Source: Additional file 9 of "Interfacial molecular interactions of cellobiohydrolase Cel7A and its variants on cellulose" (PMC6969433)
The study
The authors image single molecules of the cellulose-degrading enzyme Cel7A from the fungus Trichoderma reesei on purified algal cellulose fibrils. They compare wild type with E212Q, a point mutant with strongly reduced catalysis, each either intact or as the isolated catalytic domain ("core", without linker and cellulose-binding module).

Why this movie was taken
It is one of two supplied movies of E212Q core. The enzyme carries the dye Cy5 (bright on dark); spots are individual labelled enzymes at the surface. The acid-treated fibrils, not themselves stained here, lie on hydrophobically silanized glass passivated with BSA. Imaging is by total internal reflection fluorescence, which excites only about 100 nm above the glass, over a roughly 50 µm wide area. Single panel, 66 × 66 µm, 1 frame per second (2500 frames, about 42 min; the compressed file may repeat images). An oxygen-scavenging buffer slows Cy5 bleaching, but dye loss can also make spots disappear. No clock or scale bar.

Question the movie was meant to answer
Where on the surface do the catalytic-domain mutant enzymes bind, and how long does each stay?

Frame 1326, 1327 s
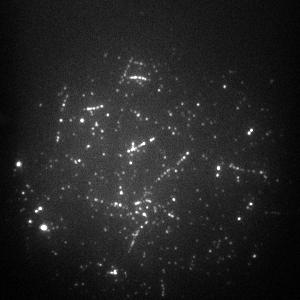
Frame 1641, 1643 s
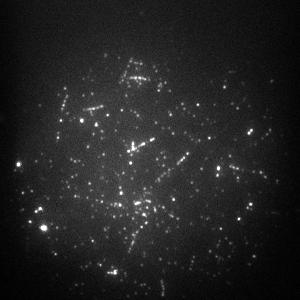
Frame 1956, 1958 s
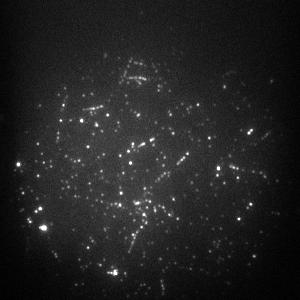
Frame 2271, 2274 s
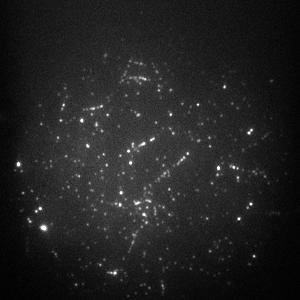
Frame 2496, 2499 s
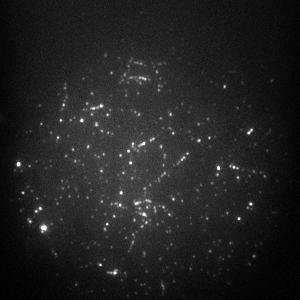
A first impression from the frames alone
A bright junction loses most of its signal within about 10 s while the outer row stays; the side branch dims partly soon after. Seen: the junction is bright at 1713 s and nearly empty at 1785 s; the notes time the loss to about 10 s near 1775 s, with partial dimming of the side branch some 15 s later. It had been one of the most stable bright sites for nearly 30 min and does not regain its brightness by 2499 s. Known: independent release or bleaching of several molecules should give separated steps. Inference: a multi-enzyme cluster, or a short chain segment with its enzymes, may have detached at the crossing, or the crossing point shifted slightly out of the evanescent field. The later dimming of the side branch hints at a local structural change that spread. One over-bright particle leaving is the simplest alternative.

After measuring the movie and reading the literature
Saturated fibril junction dims in one interval
A bright spot where two rows of labelled enzymes meet really does lose its light within one 5-second sampling interval, probably because one bright or two touching labelled enzymes left or bleached; its earlier steadiness was display saturation, and nothing measured shows the fibril junction coming apart.

Labelled catalytic domains of inactive Cel7A sit in rows on cellulose fibrils. Where a short side branch meets a longer row, the first reader saw a steady bright junction go dark and suggested that a cluster, or cellulose carrying enzymes, detached.

What cannot be tested comes first: release and dye bleaching look alike here, only every fifth frame is available, and the display is clipped.

The loss is real. Between sampled frames 1771 and 1776 the junction falls from 206 to 110 grey levels and does not recover; the outer row is unchanged and the branch tip drops 15 s later. It is the largest of 429 clean losses by uncorrected light.

The steadiness is not shown. The patch is saturated in 98-100% of earlier sampled frames. Two pixels away, unclipped light shows three clean losses but also two gains, so that spot flickered or was refilled before its final loss at 1676 s. The lost spot itself shows only its one drop.

How many emitters left? Masked light has single-spot width and 2.7 times the median arrival. A clipping-aware fit prefers two spots about 1.6 px apart. This preference is not generic: the same signature occurs in 1 of the 20 largest losses here, the junction, and 1 of 40 in two other movies. This counts against one over-bright emitter, and so does the fact that only 5 of 14 large arrivals vanished nearly whole. Two neighbours lost within 5 s is therefore the leading reading (about 50%), one bright emitter second (about 30%).

Were they linked? Same-interval pairs 3-12 px apart show no clear excess in four movies, but counts are small and the test does not reach 1.6 px. Linked release stays at about 10%.

A structural change is not supported. Five neighbours move at most 0.14 px, whereas the paper's kink shows obvious movement. The later branch loss fits the local background: 17% of arbitrary times have a similar follower.

Large losses occur in three of three other movies; whether at junctions was not tested. The paper reports stepwise disappearance and dye-limited binding, and PMC10824242 explains why brightness cannot establish clusters on such fibrils. What remains is one ordinary, unusually bright event. Unsaturated 1-s raw data would show whether it was one step or two.

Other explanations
1. Linked release of two or more cores, or a chain segment carrying them (about 11%). For: two- or three-spot fit along the branch in one interval. Against, but weak: no clear excess of same-interval loss pairs 3-12 px apart (2, 2, 7, 1 seen in main, files 8, 3, 6; about 1.9, 4.1, 5.1, 0.25 expected), and at 3-6 px 1, 0, 0, 0. The test does not reach the 1.6 px separation at issue.
2. Part of the fibril shifting out of the evanescent field (about 6%). Against: 5 neighbours move <=0.14 px; whole-frame registration unchanged at 0.2 px. One of them, (155,120), dims 135 to 113 and one, (151,128), rises 211 to 225; both vary at other times. A very local shift is not excluded.
3. Structural change spreading to the branch (about 3%). For: tip loss at 1791 and loss at (148,136) at about 1811. Against: 14 clean (25 of any kind) losses within 10 px over the movie; 17% of arbitrary start times have a clean follower within 40 s, and the junction has 1.
4. Codec, focus or splice artefact (<1%): 0 repeated frames of 499 comparisons, no global change. Saturation is real but explains only the apparent stability.

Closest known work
Nearest: PMC10824242 (opened, passages): Cy5-Cel7A on cellulose. Says clusters could appear as brighter spots but cannot be established from intensity because fibril height spreads brightness, and that a cluster's lifetime follows its last dye. Same ambiguity; differs in active enzyme and Cel7B. What is left as new is one unlinked example of close spots lost in one 5-s interval.
PMC6969433 (opened): step-like disappearance and dye-limited binding in these very data; this event not described.
PMC8390518 (opened, passages): quantum-dot Cel7A, about 90% static then dissociating without detectable movement. Same static loss; different label.
PMC13315674 (opened, passages): Cel7A with and without CBM, off-rates corrected for label bleaching. Same caveat.
PMC9442579 (search abstract only): transient endo/exocellulase clusters of three to four by AFM; mixed active enzymes.

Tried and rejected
My first reading, a clean staircase of separate losses ending here, is narrowed: the neighbouring spot also shows 2 gains. A generic preference for two spots was tested as an explanation of the fit and rejected (5 of the 20 largest main losses exceed 10 BIC units, 1 exceeds 29). Global shift, focus and repeated frames rejected. Particle drifting off: none seen, but 5-s sampling could miss it. Spread of loss to the branch: within local background rate. Same-interval neighbours: no clear excess, low counts. Illumination correction by local background is imperfect; with it, at least 12 losses exceed 230, so the event's rank depends on using uncorrected light. Failed runs: a check stopped on a file name, redone in 29; a check returned nothing, redone in 38 with the 20 largest losses per movie. Searches on Cy5 collective switching and group release gave no direct match.

